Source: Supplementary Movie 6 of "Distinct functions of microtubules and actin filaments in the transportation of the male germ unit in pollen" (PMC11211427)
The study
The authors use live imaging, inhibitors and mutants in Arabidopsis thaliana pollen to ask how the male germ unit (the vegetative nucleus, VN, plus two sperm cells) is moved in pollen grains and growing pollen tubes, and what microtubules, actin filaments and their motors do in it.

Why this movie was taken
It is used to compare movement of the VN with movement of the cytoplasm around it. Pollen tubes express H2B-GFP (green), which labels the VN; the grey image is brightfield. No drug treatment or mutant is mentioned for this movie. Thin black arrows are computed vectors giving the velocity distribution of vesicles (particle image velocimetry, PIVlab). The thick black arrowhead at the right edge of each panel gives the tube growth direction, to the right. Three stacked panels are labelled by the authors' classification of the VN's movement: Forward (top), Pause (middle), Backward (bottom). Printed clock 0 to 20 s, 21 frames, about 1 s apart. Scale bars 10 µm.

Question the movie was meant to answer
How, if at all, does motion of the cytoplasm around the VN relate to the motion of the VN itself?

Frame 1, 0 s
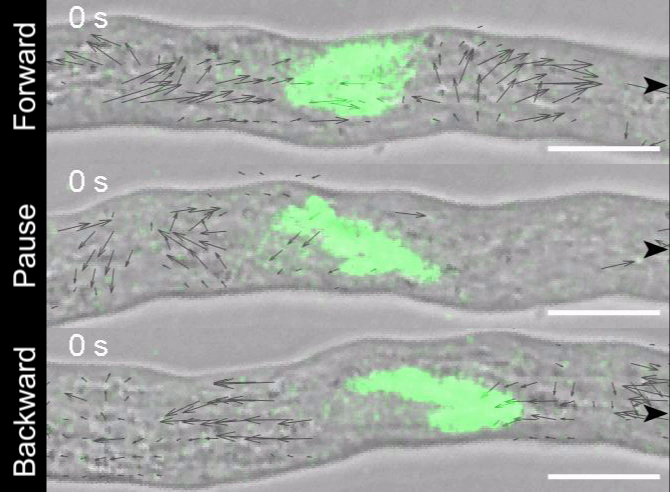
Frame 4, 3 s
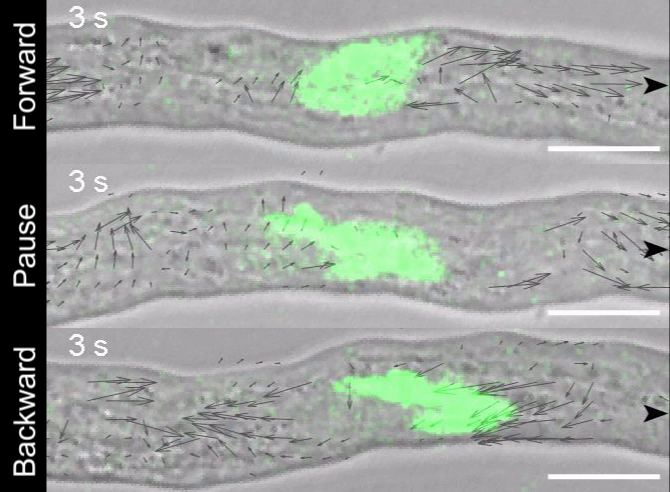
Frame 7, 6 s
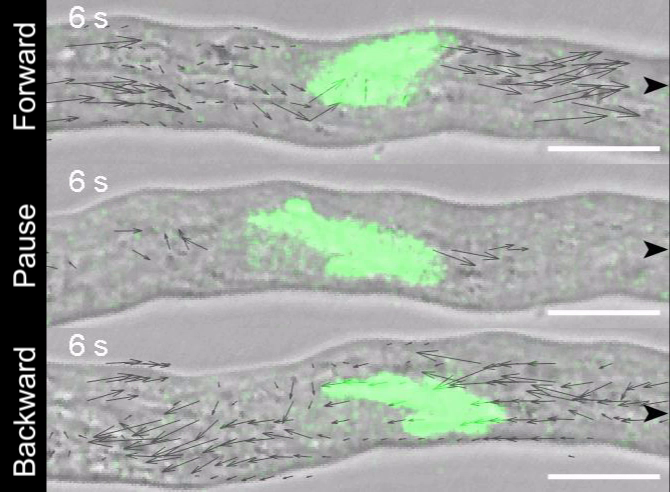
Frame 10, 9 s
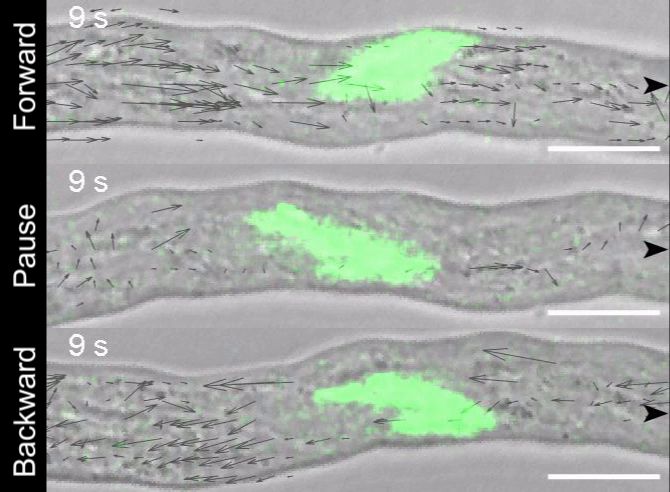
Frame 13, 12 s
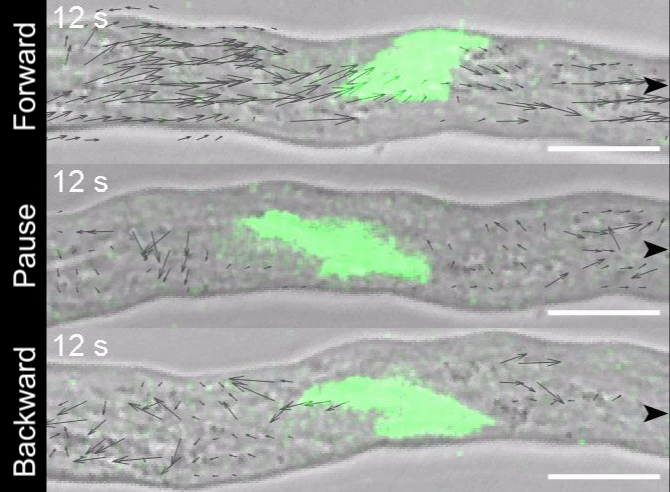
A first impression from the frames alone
Nuclear shape polarity matches drift direction in all three tubes, including the paused one. Seen: each VN lies obliquely across the tube. In the Forward tube, the tapered corner pressed against one cortex faces the tip and leads. In the Backward tube, a thin arm along the cortex faces the grain and leads the retreat. The Pause VN has a similar rear-facing cortical arm, and it creeps rearward by roughly 1.5 µm although vesicles ahead of it often run tipward. Inference: the tapered cortical end may be where pulling force enters, for example a cortical cytoskeletal track. Shape would then predict direction better than local flow does, and 'Pause' may be a weakly pulled or balanced backward state. With one tube per class this could be chance. The background does not say whether the panels are different tubes.

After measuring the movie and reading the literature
Nuclear shape does not predict drift direction
The three panels almost certainly show one pollen tube filmed at three moments; the thinner end of its nucleus leads in two clips, but in four other tubes it led no more often than chance.

What is untested comes first. No other movie samples a tube every second, the order of the three clips is unknown, and Movie 6 shows no cytoskeleton. Cause and mechanism therefore stay open; what follows concerns one tube at 1 s and four tubes at 30-40 s.

The first reader proposed that each of three nuclei has a tapered end on the wall facing its direction of travel. The drifts are real: +7.7 µm Forward, -8.3 µm Backward and -1.8 µm Pause in 20 s. The tapered end leads in 2 of 3 clips, Backward in 21/21 frames and Forward in 17/21. Pause has no stable taper (10/21 front tapered).

The rest does not hold. All 3 panel pairs register as overlapping stretches of one tube (r = 0.89, 0.92, 0.87; flipped controls at most 0.58), so this is presumably one nucleus in three windows, not three agreeing cells. The end against the wall leads in only 1 of 3 clips: in Backward the blunt trailing end touches, and in Pause the trailing end is nearer for most of the clip. In Forward, front taper appears about two seconds after faster motion starts, a single event.

Elsewhere the rule is at chance. Across Movies 3, 8, 4 and 5 the tapered end led the next step in 82 of 152 steps, against 81.3 ± 5.9 in time-shifted controls (p = 0.52); in the two untreated tubes 24 of 46. The wall-nearer end led in 23 of 46 there. Fig. 6b adds one counter-example: a Pause nucleus with the same tilt whose box drifts about 1.2 µm forward, read by eye.

Some results lean the other way. Both strongly moving clips match. Taper correlates with the next step in Forward and Pause (rho 0.48, 0.64), though inversely in Backward (-0.59), on autocorrelated frames. Movie 4 has a weak trend of taper following motion (rho 0.20-0.24). Supplementary Fig. 7a shows thin tip-facing ends in forward frames. A brief coupling at the seconds scale is therefore not excluded.

Whether shape beats flow is not shown: my rough flow estimate had the right sign for each moving clip but no frame-level relation.

The ordinary reading, an inference, is a deformable nucleus lying diagonally in a wavy tube and stretched as it moves. The source paper already reports a leading edge meeting microtubules in both directions, and wit12 work links elongation to force. What remains is a caution: Movie 6's panels are not independent cells, and its Pause clip differs from Fig. 6b. Fig. 6d draws on 10 cells, so that plot is unaffected.

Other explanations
1. Traction at a tapered cortical end (first reader). For: Forward corner on wall; paper reports VN leading-edge contact with microtubules 89% of the time. Against: contact at the trailing end in Backward and mostly Pause; 82/152 and 23/46, both at chance; Fig. 6b. About 0.1 as a general rule; a seconds-scale version is untested.
2. Deformation follows movement. For: Forward taper appears about 2 s after faster motion begins (1 event); weak trend in Movie 4. Against: no such relation in Movies 3, 8 or 5; Backward is already tapered at its first frame. About 0.35, can coexist with 3.
3. Posture set by local tube geometry: clips lie at about 42-50, 26-28 and 8-17 µm along the tube. No second pass at one place, so untested. About 0.35.
4. Streaming orders the clips. My masked flow estimate gives, ahead/behind, Forward +0.29/+0.36, Backward -0.09/-0.43, Pause +0.09/-0.02 µm/s: right signs for clips, but no frame-level relation (rho 0.26, 0.11, -0.39, all p>0.09). So neither shape nor flow was shown to be the better predictor.
5. Focus or threshold artefact: affects early Pause outline; the overlay is saturated. Does not explain Forward or Backward shapes.

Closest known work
PMC11211427 (source, opened): nearest. VN leading edge meets microtubules in either direction. Same: a directional leading edge. Differs: no taper or wall-contact rule.
PMC7529407 (opened, passages): wit12 vegetative nuclei rounder than stretched wild-type ones; reduced elongation proposed to reflect reduced force. Differs: no front-rear asymmetry.
PMC4765795 (opened, passages): SUN-WIP-WIT and VN migration; myosin XI-i dispensable for it. No shape-direction link.
PMC7921805 (opened, passages): tug-of-war model with cortical KCH kinesins, for sperm cells, resembles the 'balanced pause' idea.
Left as new: nothing biological that the data establish; only the note that Movie 6's panels are one tube.

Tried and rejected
Darkest-pixel wall tracing failed in Forward and Backward; replaced by halo-edge tracing, which still jumps locally, so its B/P wall-profile correlations were poor (-0.38 top, 0.35 bottom); the same-tube result rests on image registration, and the P/F upper wall r=0.994, lower 0.87.
First taper test admitted white arrowheads and fragments; it gave 12/25, 15/23, 42/76, 30/63. Repeated with stricter mask.
Wall contact in Movies 4 and 5 discarded: tube mask filled the panel (gaps 60-113 px), so pooled wall result (68/152) is not used. In Movies 3 and 8 it uses fluorescence outlines, a coarser wall than brightfield.
Own flow estimate has burned-in arrows masked and is weak; shape versus flow could not be ranked.
Taper index has no synthetic control; it does recover the plainly rear-tapered Backward nucleus in 21/21 frames.

